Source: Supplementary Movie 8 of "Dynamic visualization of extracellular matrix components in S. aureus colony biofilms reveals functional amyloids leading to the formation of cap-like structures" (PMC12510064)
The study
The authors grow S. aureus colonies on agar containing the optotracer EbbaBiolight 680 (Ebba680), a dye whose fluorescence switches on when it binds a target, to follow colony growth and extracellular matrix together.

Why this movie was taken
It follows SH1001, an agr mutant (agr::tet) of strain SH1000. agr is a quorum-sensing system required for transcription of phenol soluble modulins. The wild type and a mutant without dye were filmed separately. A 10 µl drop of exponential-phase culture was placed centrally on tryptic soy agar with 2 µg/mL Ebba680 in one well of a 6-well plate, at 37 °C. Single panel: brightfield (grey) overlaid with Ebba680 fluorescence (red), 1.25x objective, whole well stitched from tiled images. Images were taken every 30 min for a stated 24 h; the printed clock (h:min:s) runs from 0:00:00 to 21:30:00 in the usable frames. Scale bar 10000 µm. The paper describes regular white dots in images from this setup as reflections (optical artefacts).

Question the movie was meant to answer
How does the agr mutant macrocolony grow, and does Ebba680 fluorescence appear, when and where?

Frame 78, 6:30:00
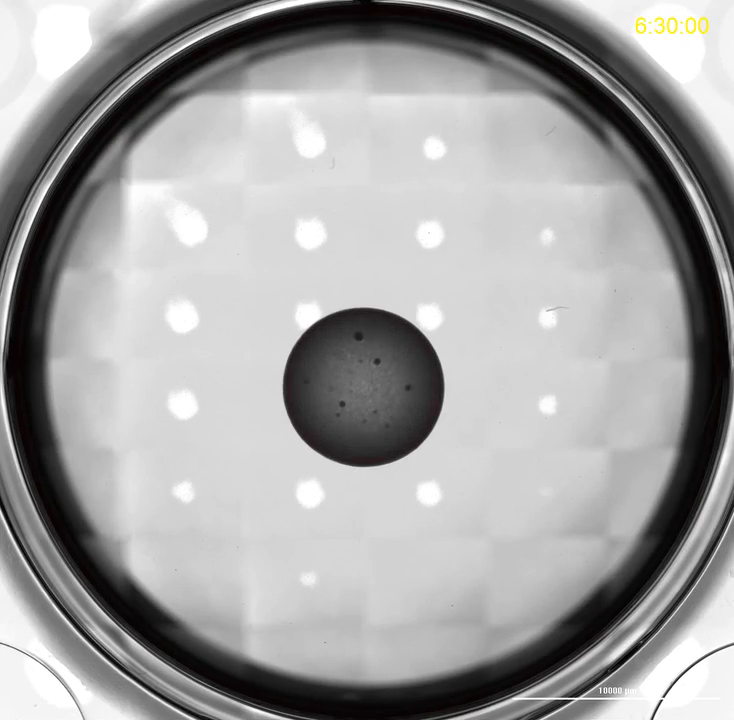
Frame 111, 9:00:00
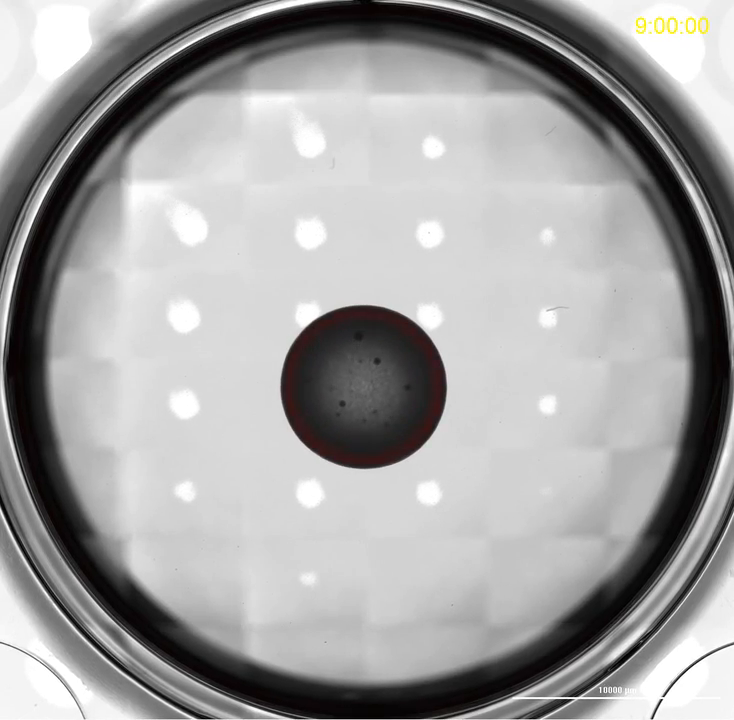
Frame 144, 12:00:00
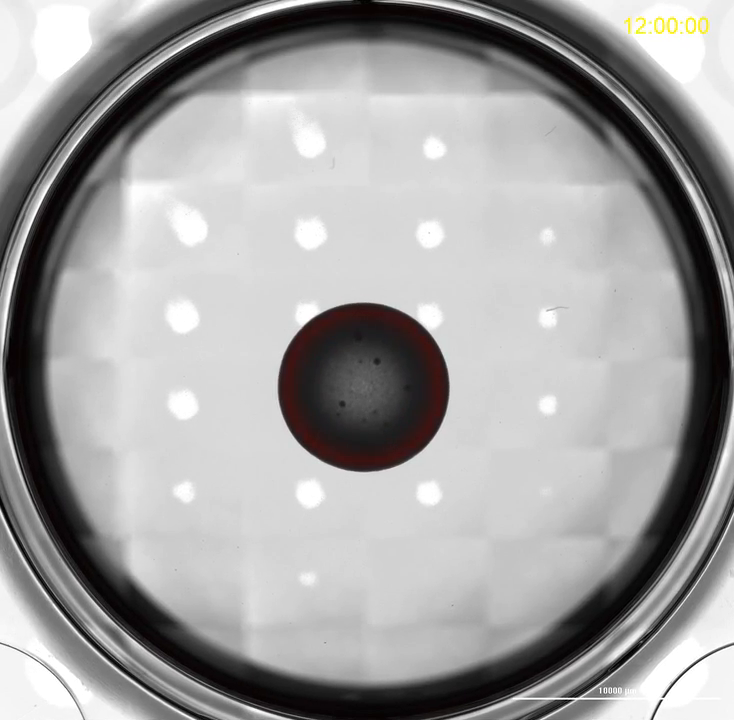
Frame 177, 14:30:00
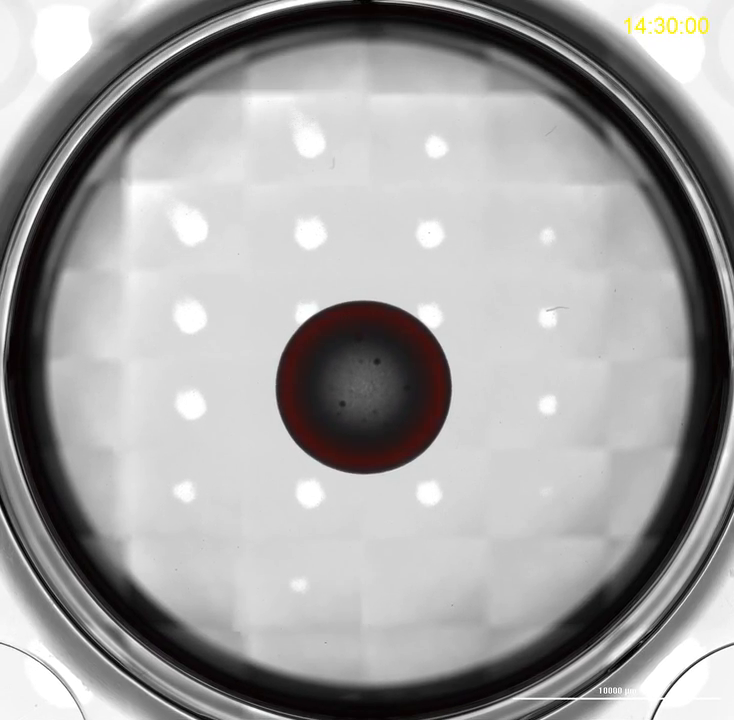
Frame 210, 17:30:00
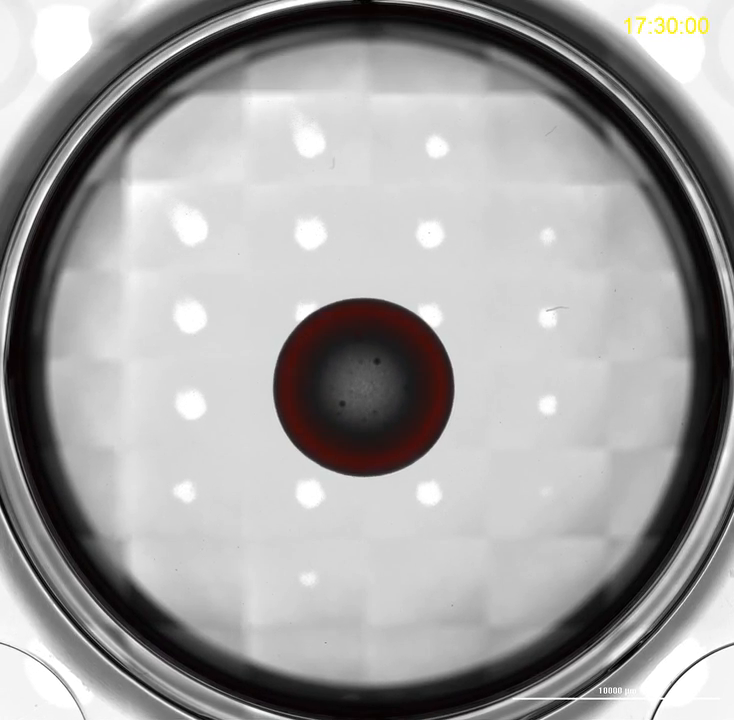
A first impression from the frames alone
The strongest Ebba680 band stays at the inoculation edge while the margin moves away. Seen: from its first appearance at 6:00-6:30 the brightest Ebba680 line lies at or just inside the original drop edge. It stays there to 21:30, while the margin moves about 0.8 mm beyond it (my earlier measurements). The band broadens inward and outward around this line. A front of active edge cells would carry its peak outward, so the pattern looks like a lasting imprint of how the population was seeded. Inference: dense deposition at a drying drop edge, plus early access to fresh agar and dye, could fix where dye-binding material accumulates. The wild type filmed separately reportedly shows a band in a similar place, so the imprint need not depend on agr. Position is well supported; cause is not.

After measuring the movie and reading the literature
Dye band stays where the first drop ended
In the two dye-grown Staphylococcus colonies filmed, the brightest dye ring stays near the edge of the original drop while the colony grows past it, and newly covered ground brightens on a similar schedule, so the drop edge may be brightest simply because it is the oldest uncrowded ground.

What cannot be settled comes first. No available movie removes or alters the drop edge, no height map exists and only display values are available, so the cause of the ring is untested. One colony was filmed per condition.

The observation holds. In 2 of 2 dye colonies the brightest Ebba680 line stays near the original drop edge. In the agr mutant the peak moves from 74 to 76.5 px between 8:00 and 21:30, about 0.12 mm, while the margin moves 0.57 mm; in wild type it moves 80.5 to 82 px while the margin moves 85.8 to 92.7 px. In 2 of 2 no-dye colonies the darkest brightfield ring also remains near the drop edge, so the red band coincides with what may be a ridge of biomass.

The movie shows red only where it exceeds grey, and the paper's unmerged panel at 6 h is a faint disc where its overlay shows a rim. First appearance and widening of the band are therefore partly display effects. The peak position is not.

The reader argued that active edge cells would carry the peak outward. That does not follow, because fluorescence accumulates. Late increments do have a local maximum moving outward with the margin. Beyond the drop edge, mutant intensity follows time since the margin passed (residual SD 0.87 of 7.81), but distance behind the margin does almost as well (1.01). In wild type, whose margin slows, age is better (2.51 against 5.82). That preference rests on one colony, and even there equal-age points are somewhat brighter further out.

The drop edge joins the new-ground curve after a fitted start-up: a steady 5.0-5.3 h in wild type, but drifting from about 4 to 6 h in the mutant, so the mutant edge later lags the curve. Neither colony shows a late excess at the drop edge that would call for an imprint. Yet an early dense rim is present in 2 of 4 movies and not clear in the other 2, so a drying-edge contribution stays open.

My reading, at about 65%, is that the drop edge is brightest because it is the oldest ground that was not crowded. Crowding inside the drop, and matrix rather than thickness as the source of signal, are inferred.

The source paper describes a peripheral signal and shows the ring in Figs 1D and 4A without a profile; supplementary figures could not be opened. The nearest paper I opened, on Salmonella, already ties the core to drop volume and says matrix forms on site after colonisation. What is left is the S. aureus measurement: a modest new case of a known kind. Raw fluorescence with height maps, and colonies without a drying edge, would decide.

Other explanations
1. Biomass/thickness ring with no specific matrix control (about 60% as a contributor; compatible with the best explanation). For: 2 of 2 no-dye colonies have their darkest ring at r=77-78 and 85-87 px throughout, while margins move 79 to 95 and 88 to 101 px. Against: brightfield is near black late and the rim may be partly lensing; no height data.
2. A profile fixed to the margin (moving edge thickness) explains the new ground, about 25%. For: in the mutant distance fits almost as well as age (1.01 vs 0.87). Against: wild type 5.82 vs 2.51, 1 colony.
3. Lasting imprint of dense deposition at the drying edge (coffee ring), about 15% as main cause; not directly tested. For: edge/mid optical-density ratio 1.7-1.9 at 1-2 h in the main movie and 1.8-2.5 from 0.5 h in wild type + dye (very low densities). Against: about 1.0 until 2.5 h in no-dye wild type (alignment imperfect), 0.83, 1.1, 1.5, 1.2 in no-dye mutant. So 2 of 4 movies show an early dense rim, 2 of 4 do not clearly.
4. Display masking makes the band position, about 10%. It does distort onset and width, but R has a true interior maximum and the unmerged wild-type panel shows a bright ring inside the margin at 24 h.
5. Peak at a constant distance from the margin: excluded, the gap more than doubles in both colonies in the mutant (0.37 to 0.83 mm) and doubles in wild type (5.3 to 10.7 px).
6. agr-dependent PSM band: not needed for position, since agr::tet shows it; strength differs (about 75 vs 250 display units, not calibrated between movies).

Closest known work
Nearest: PMC8605384 (opened), same group, Salmonella on Ebba680 agar. Same: the core scales with drop volume (1-25 µl); outer core brighter than inner core in cells and curli; a bright ring borders the core; new ground stains on its own later schedule ('ECM forms on site after bacteria colonize the surface'); the growing fringe precedes stain. Left as new: a near-stationary peak measured in S. aureus in 2 colonies, with and without agr, and intensity on new ground plotted against time since margin passage.
PMC11305213 (opened): uropathogenic E. coli, region kinetics around the inoculum boundary, bidirectional growth of the intermediate region.
PMC6119863 (abstract only): E. coli macrocolony matrix follows vertical nutrient gradients.
PMC6411370 (abstract only): colony expansion limited by mechanics.
Coffee-ring searches returned mostly drop-drying physics.

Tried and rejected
R minus G and its increments: rejected because the overlay masks red under grey (replaced by). Shape test of peak against drop or margin: inconclusive, colonies too round (peak vs drop edge r=0.45 and 0.20, vs margin 0.43 and 0.59; in wild type this leans towards the margin, against an imprint and against a strictly fixed peak). The r=0.84 between peak displacement and margin advance in wild type shares the drop-radius term and was not used. R on G regression by angle: noisy. Sector age/distance test in the mutant: little separation. Most dark spots lost. Two scripts failed part-way. Supplement figure page would not open.

